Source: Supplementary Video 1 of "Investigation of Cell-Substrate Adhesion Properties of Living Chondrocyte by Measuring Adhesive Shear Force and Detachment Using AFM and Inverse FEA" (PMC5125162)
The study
The authors measure how single living human primary chondrocytes adhere to plastic Petri dishes after 3, 6 or 24 hours of seeding. They use an atomic force microscope (AFM) tip to apply a sideways force to a cell, and compare the experiments with computer simulations.

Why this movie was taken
Videos 1 to 3 show details of the AFM lateral-force experiment. The cantilever is moved quickly to the middle of a cell during contact-mode scanning, so that the cell is loaded in a single scan line; the stated scan speed is 50 µm/s. The view is a single panel of transmitted light, with no fluorescent marker. The dark pointed bar entering from the top in the first frame is presumably the cantilever; it is absent from the last frame. The seeding time is not labelled; file order suggests 3 hours, but this is unsure. No clock or scale bar is seen in these two frames, and the frame interval is not given.

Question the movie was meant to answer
How do a chondrocyte and its contact with the dish respond when the AFM tip pushes it sideways?

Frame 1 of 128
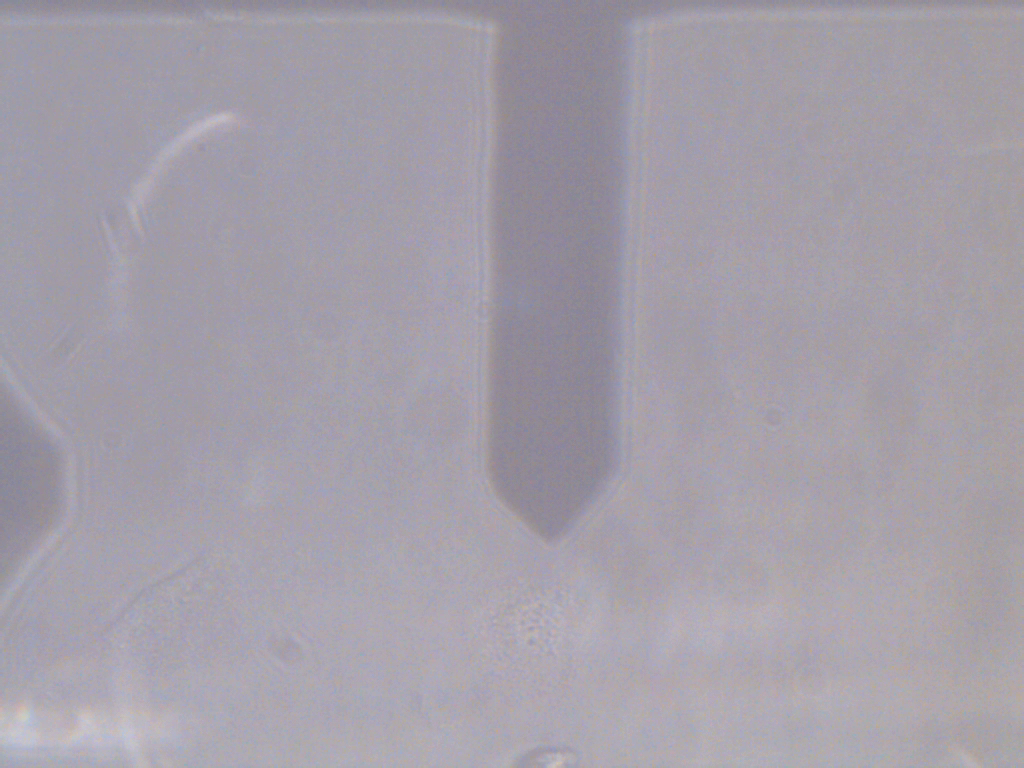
The system is a living human chondrocyte holding on to plastic. In cartilage this cell sits rounded in its matrix; on a dish, as known from other work, integrins bind adsorbed proteins such as fibronectin, cluster, and connect through talin and vinculin to actin. As these adhesions accumulate, the cell spreads, flattens and shares any load among more bonds. The AFM tip is about to test this by pushing sideways: the cytoskeleton and cytoplasm should deform first, passing shear to the basal adhesions, which hold or peel depending on their number and strength. At a stated 50 µm/s, the push probably leaves little time for active remodelling, so the early response should be mainly mechanical.

For now, every cell in view appears unloaded, and the one to be tested cannot yet be named. A granular patch, probably the organelle-rich centre of a thinly spread cell, lies just beyond the cantilever's pointed end, but a cell hidden under the opaque cantilever is at least as likely a target: in companion films from the same study, the tip drags a thin cell that lay beneath or beside the cantilever. A second faint, granular area with a curved edge to one side is probably another flattened cell, while a compact, refractile body farther ahead could be a rounder, less spread cell. Such flatness would suggest established adhesion, but this frame cannot establish seeding time or adhesion strength, nor whether the tip is touching a cell.

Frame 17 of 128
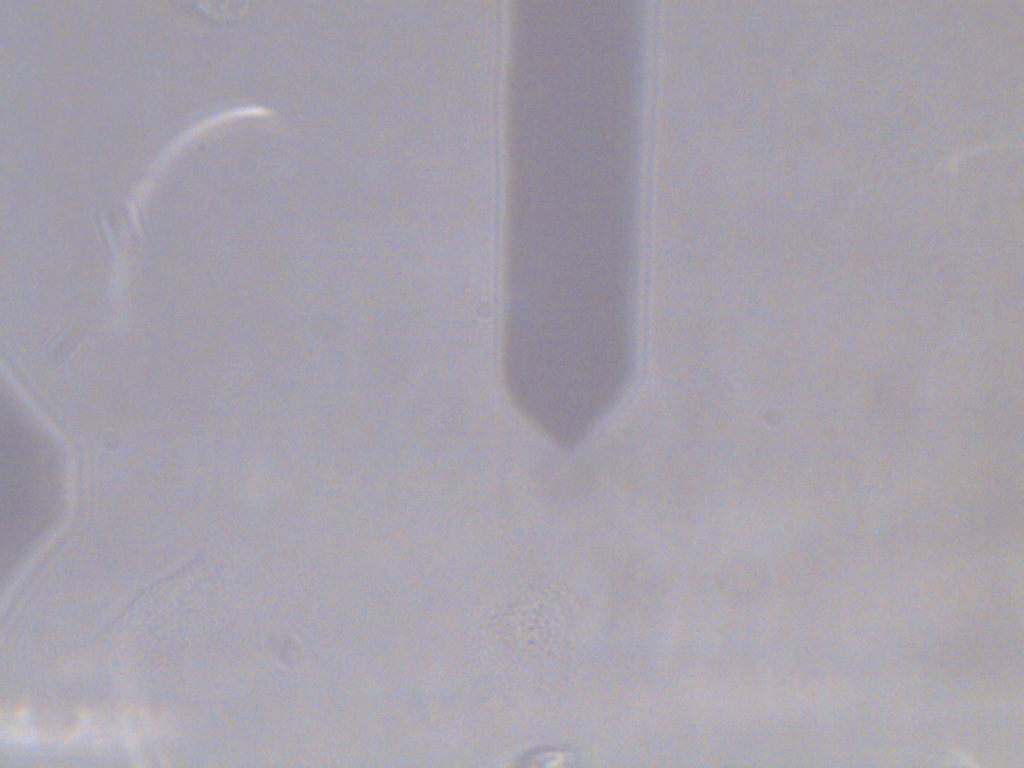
The chondrocytes in view are still at rest and show no mechanical response, because the cantilever draws away from the granular patch instead of pushing into it. Its pointed end retreats steadily, mostly along its own axis, roughly doubling its distance from the patch centre, while the patch, the flattened cell to one side and the compact refractile body keep their positions and outlines. No cell material trails the retreating tip, so nothing suggests that cell membrane was stuck to it. The patch's immobility fits a cell anchored to the dish, but it says nothing about bond strength, since no force has visibly reached it.

The granular patch is therefore unlikely to be the target. The retreat could be repositioning, or it could already be the approach to a cell hidden under the shaft: in companion films of other cells, the same backward movement ends with the tip catching and dragging a cell. As the cantilever's base leaves view, it uncovers part of another rounded, granular body to one side, possibly a second compact chondrocyte.

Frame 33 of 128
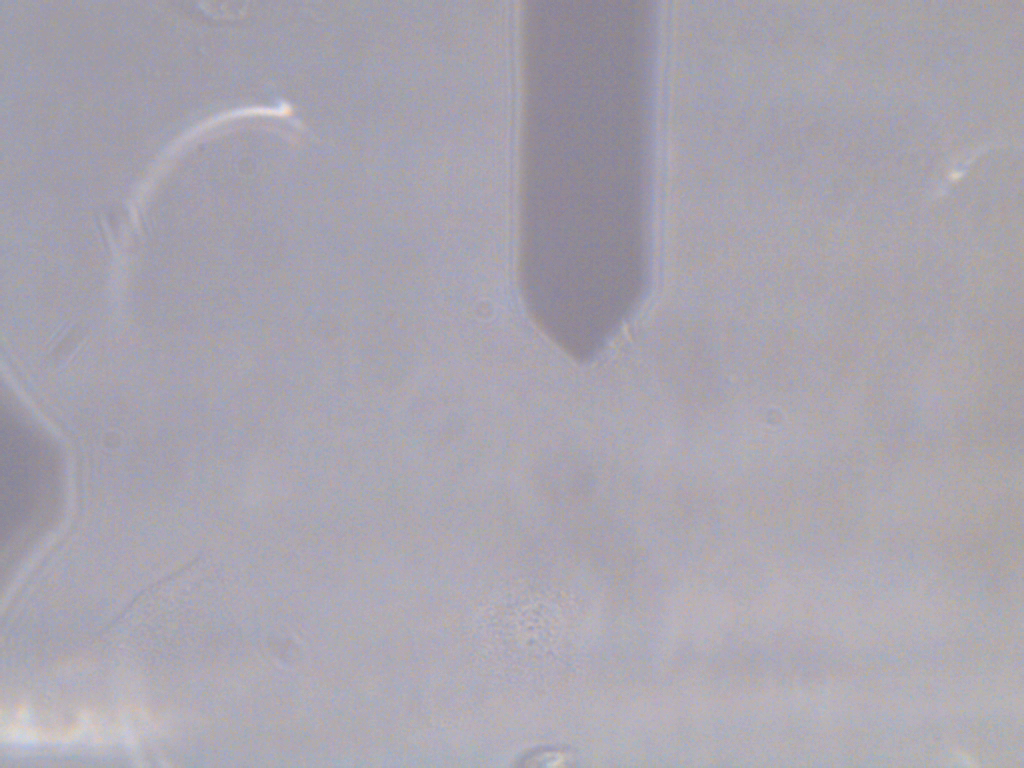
The chondrocytes in clear view remain mechanically unloaded, but the cantilever is probably uncovering part of another one. The tip keeps drawing back from the granular patch, with a slight sideways drift, and slows markedly toward the end. As it does so, a small refractile strand or edge appears beside its sloping end and stays in place while the cantilever edge moves past. A structure fixed to the dish behaves this way; membrane stuck to the tip would travel with it. It may be the margin of a chondrocyte still hidden under the cantilever, where a thicker or folded border bends light strongly, though adherent debris could look similar.

If it is a cell, it becomes a better candidate target than the granular patch, which again shows no displacement or change in texture. No visible cell stretches, slides or peels, so the load on integrin adhesions is still untested. The slowing fits fine positioning before the scan, but cannot reveal whether the tip has touched a cell.

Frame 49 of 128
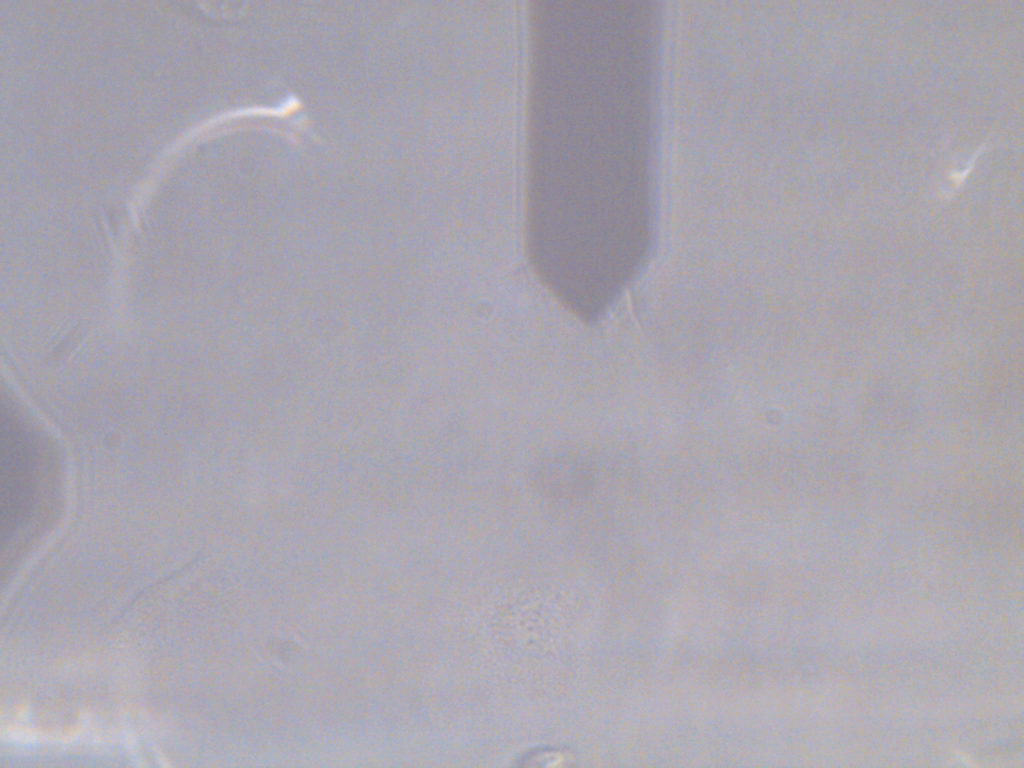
The strand beside the tip is probably the margin of a chondrocyte being uncovered, still without a clear mechanical response. As the cantilever creeps back along its axis, the strand lengthens only at the end nearest the cantilever; its far end holds position. That pattern fits a border fixed to the dish emerging from cover, and strengthens the earlier reading. A membrane tether stretched between tip and dish could also lengthen this way, but the strand shows no clear straightening or swing toward the tip. A faint mark has also appeared at the opposite shoulder of the cantilever. If both are cell borders, the hidden cell could extend beneath the cantilever, though that is a guess.

The granular patch and the compact body ahead remain in place with unchanged texture, so their contacts with the dish are still unchallenged. This slow drift looks like continued positioning rather than a rapid scan, leaving the integrin adhesions effectively untested in what can be seen.

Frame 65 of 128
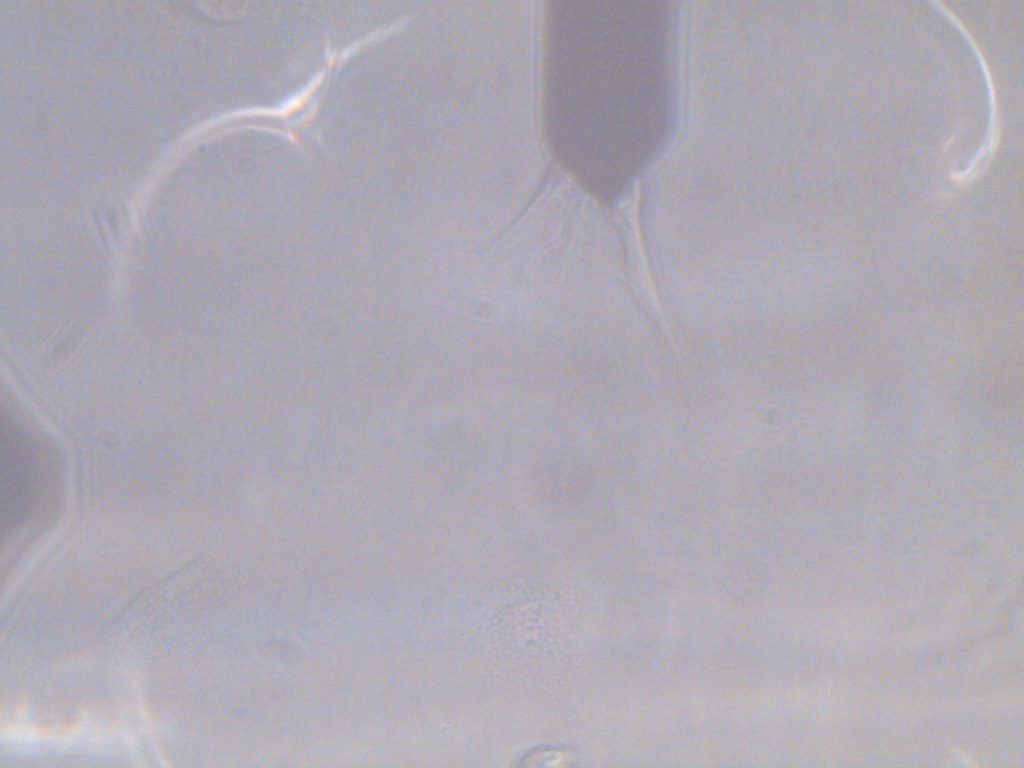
A chondrocyte is now probably under tension: the retreating tip seems to be dragging it while part of its margin stays attached to the dish. The refractile strand roughly triples in visible length, a second border emerges at the opposite shoulder, and fine lines fan out between them. The strand also swings outward instead of simply being uncovered in place, and its visible far end extends away from the tip, so my earlier reading of a border merely coming out from cover now looks doubtful. A thin, flat margin that was nearly invisible while stuck down would become visible in this way as it is pulled taut. The lines could be tension folds or retraction fibres, with cortex and actin passing the pull to integrin adhesions at their far ends. A trailing membrane stuck to the tip would look similar. Companion films of other cells show the same fan, so this is probably the loading stroke itself.

The granular patch, the flattened cell beside it and the compact body stay put, so the pull does not visibly move the other cells. The bright arcs that extend on both flanks are not cell borders: they sit in the same places in films of other cells. A blurred, wrinkled body enters from the side away from the cantilever's base, from about frame 55, and drifts inward. It is probably loose material above the dish. Complete detachment of the loaded cell is not visible.

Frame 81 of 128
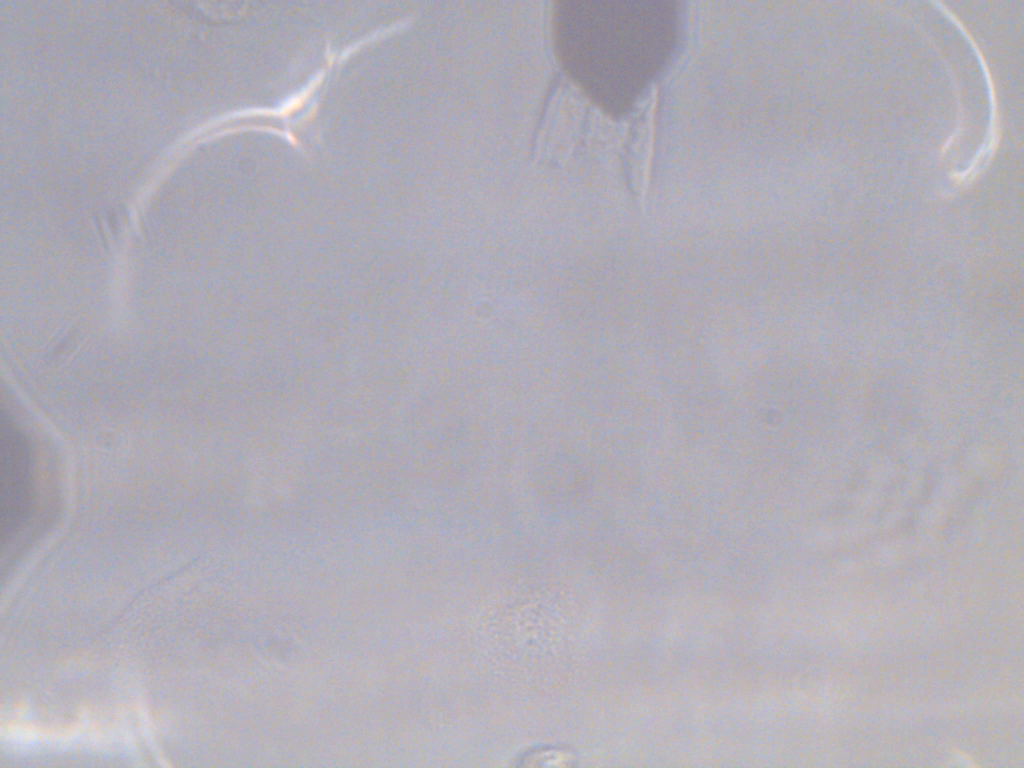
The chondrocyte is now losing its grip on the dish: its trailing margin peels free and is pulled in behind the retreating tip. The far ends of the strand and of the opposite border both travel with the tip; the strand's end moves about one and a half times as far as the tip, the other border's end only slightly farther while it swings inward. Both borders end up about a quarter to a third shorter. The strand shortens fastest early in the interval, roughly frames 65–73, then its end follows almost at the tip's pace. That fits elastic recoil of stretched cortex and membrane once adhesions fail, then dragging of a largely released margin. The splayed lines draw together into folds, as slack membrane would.

No obvious fibres remain where the ends had been, so bonds to the dish probably gave way rather than the cell tearing, though thin remnants could escape this contrast. In HeLa cells loosened with enzyme, the tips of retraction fibres likewise slide rather than hold (PMC10165398). Attachment beneath the cantilever remains hidden, so complete detachment is unproven.

The granular patch and the flattened cell near it stay anchored. The wrinkled body keeps drifting diagonally into the field, with no visible link to the tip.

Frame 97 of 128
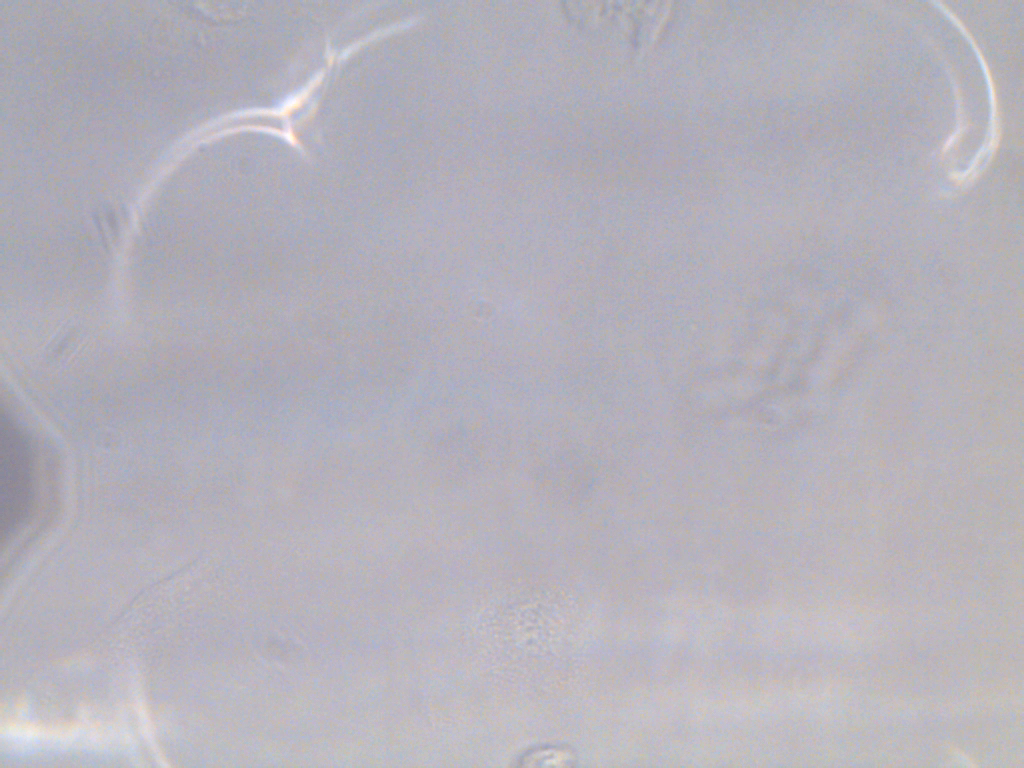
The chondrocyte's freed margin now travels with the tip, and the adhesions that held it appear to offer little further resistance. The splayed folds follow the retreating tip until it leaves view, shortening slightly but not stretching out again, as strong remaining anchors would make them do. They also stay drawn out rather than rounding up, so cortex and membrane probably remain caught under the tip; time may also be too short, since enzyme-loosened HeLa cells took about 15 minutes to round, using actomyosin (PMC10165398). No cell material is visible along the cleared path, which fits bond failure at the dish, though whether the whole cell has detached remains hidden.

The wrinkled, blurred body continues its diagonal drift toward the tip's path. It is probably a loose cell or cell sheet floating above the dish, carried by fluid flow. It moves about one and a half times as fast as the tip and shows no visible link to it, so simple towing is unlikely, and its origin is unknown. A tiny bright particle creeps in the same general direction far more slowly, which would fit weaker flow close to the dish. The granular patch and compact body ahead stay anchored.

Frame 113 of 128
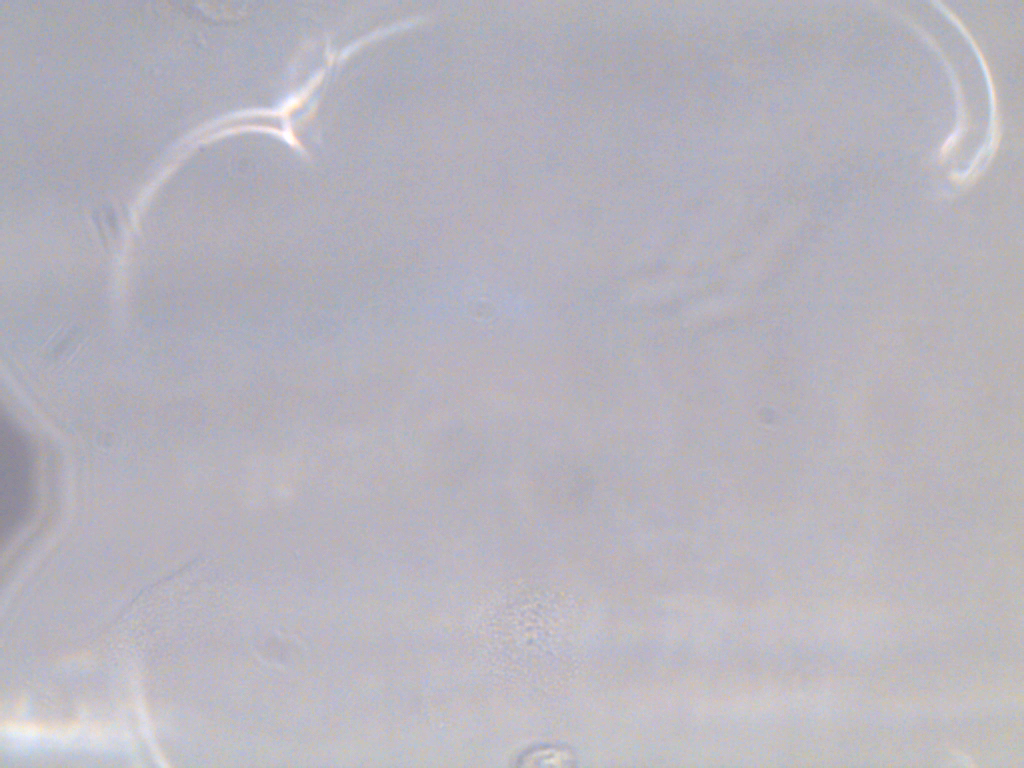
The detached material has now left the chondrocytes that are still attached, and nothing in view is under visible load. The last folded margin trailing the tip slips out of view by about frame 103 without stretching back toward the dish, so no remaining anchor is seen. Whether that cell came off whole, or later re-formed contacts, can no longer be judged here.

The wrinkled body keeps drifting in nearly the same direction but more slowly, about two-thirds of its earlier pace. Its folds change from one moment to the next and lose contrast toward the end, so it is probably a suspended cell or membrane sheet that is turning or passing through focus; real unfolding is also possible. A drift that continues but slackens after the tip has gone from view fits fluid flow dying down, though a link outside the field cannot be excluded.

The granular patch, the flattened cell near it and the compact body ahead hold position, so the disturbance that carries loose material does not visibly displace cells anchored to the plastic.

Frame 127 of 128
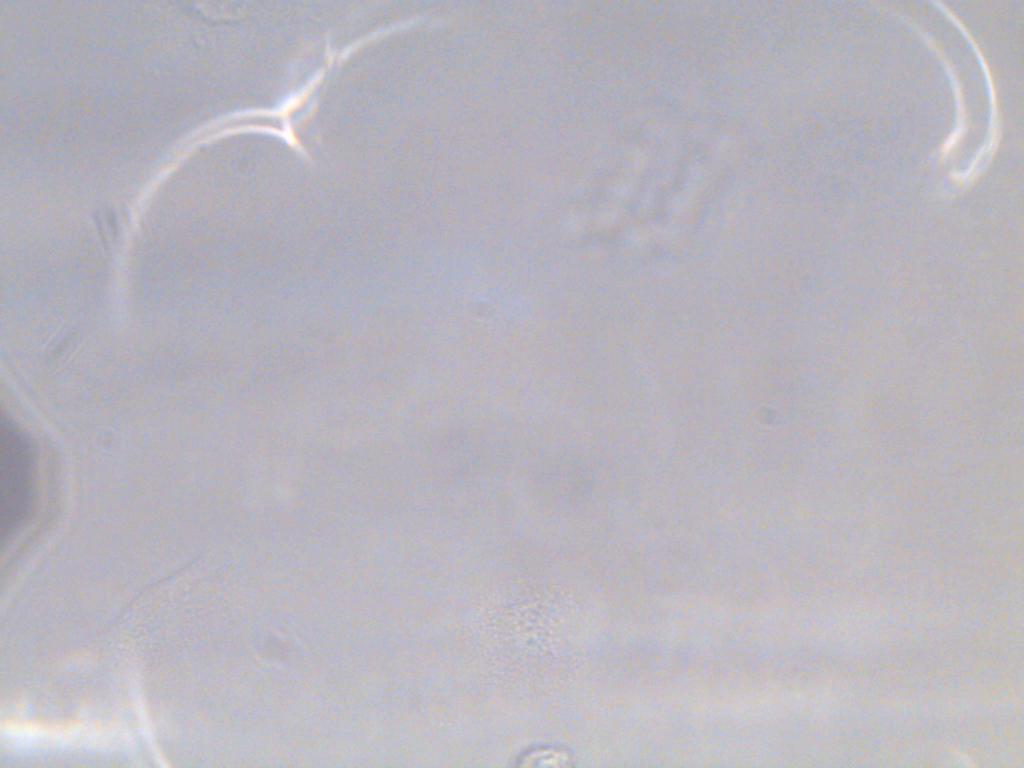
The cells still attached to the dish stay anchored, while the loose, wrinkled body keeps drifting and probably turns over or passes back through focus. Its faint streaks reorganise abruptly, near frame 117, into several broader parallel folds, which remain clear as it creeps on toward the side where the cantilever left. Because the folds return, lasting unfolding now looks unlikely; tumbling or a change of focus explains the earlier fading better. A suspended cell sheet or membrane remnant would behave this way, with no basal adhesions to resist gentle flow, but its identity remains uncertain.

The granular patch and the flattened cell near it do not move visibly or change texture, and the compact body at the field edge stays where it was. No new cell material appears on the path the dragged cell left.

Taken together, the movie most plausibly shows a margin pulled, peeled from the plastic and carried off with little resistance afterwards. It does not give the bond strength, show whether the whole cell came off, or show whether adhesions re-formed.

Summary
A chondrocyte on plastic is held by its basal contacts, which in other work are integrin clusters linked through talin and vinculin to actin. Pulling deforms the cortex and cytoplasm first and then loads those contacts, which hold or peel. No time scale is given, so I use frame numbers. In frames 1–33 the cells in view showed no response as the cantilever retreated from the granular patch, and a refractile strand emerged at the tip. By frame 65 the strand had lengthened about threefold, with a second border and fine lines fanning between them, so a cell that had lain under the cantilever was probably being stretched between tip and dish. By frame 81 both borders had shortened by about a quarter to a third while following the tip, fitting failed adhesions and recoil. By frame 97 only folded material remained at the field edge, and by about frame 103 it had gone. A wrinkled body drifted separately from about frame 55 to the end. The granular patch and the flattened cell near it stayed in place; they do not appear in films of other cells, so they are probably cells anchored to the dish. The bright arcs on the flanks recur in those films and are not cell borders.

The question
Partly. The cell seems to respond in sequence: its margin stretches while its far contacts hold (frames 49–65), these contacts release and the margin recoils (65–81, fastest before about 73), and then the freed material follows the tip with little visible resistance (81–97). Companion films of two other cells show the same fan of lines behind a retreating tip, so the response is not peculiar to this cell. No obvious remnants stay on the dish, so failure at the cell–plastic contact is more likely than tearing. However, the movie mainly shows trailing material being dragged. First contact, the push on the cell body and the main adhesive area are hidden under the cantilever or out of view. Force, bond strength, whole-cell detachment and the effect of seeding time cannot be read from it.

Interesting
1. Fine lines fan out between the two stretched borders (frame 65). They could be retraction fibres ending at discrete adhesions, or tension folds in membrane and cortex. Confidence is fairly high that they reflect load, since the same fan appears in the companion films, and low on which. Imaging labelled actin and paxillin during the pull, with interference reflection of the contacts, would separate these.

2. The released margin shortens quickly but stays drawn out and folded (frames 65–97), suggesting partial elastic recoil with slow or incomplete recovery. Continued grip by the tip could do the same, and active rounding may need longer: enzyme-loosened HeLa cells rounded over about 15 minutes, using actomyosin (PMC10165398). Confidence is moderate. Lifting the tip after release and tracking recovery, with and without actin or myosin inhibitors, would test it.

3. A wrinkled body drifts toward the side where the tip left, moves faster than the tip, and slows but continues after it has gone (frames 55–127). It could be a detached cell or membrane sheet still holding folds, which would suggest a stiff cortex or matrix coat. Its texture fades and returns, which fits turning or a change of focus. Confidence is low. Refocusing, membrane, nuclear and viability dyes, and tracer beads for flow would identify it and its motion.

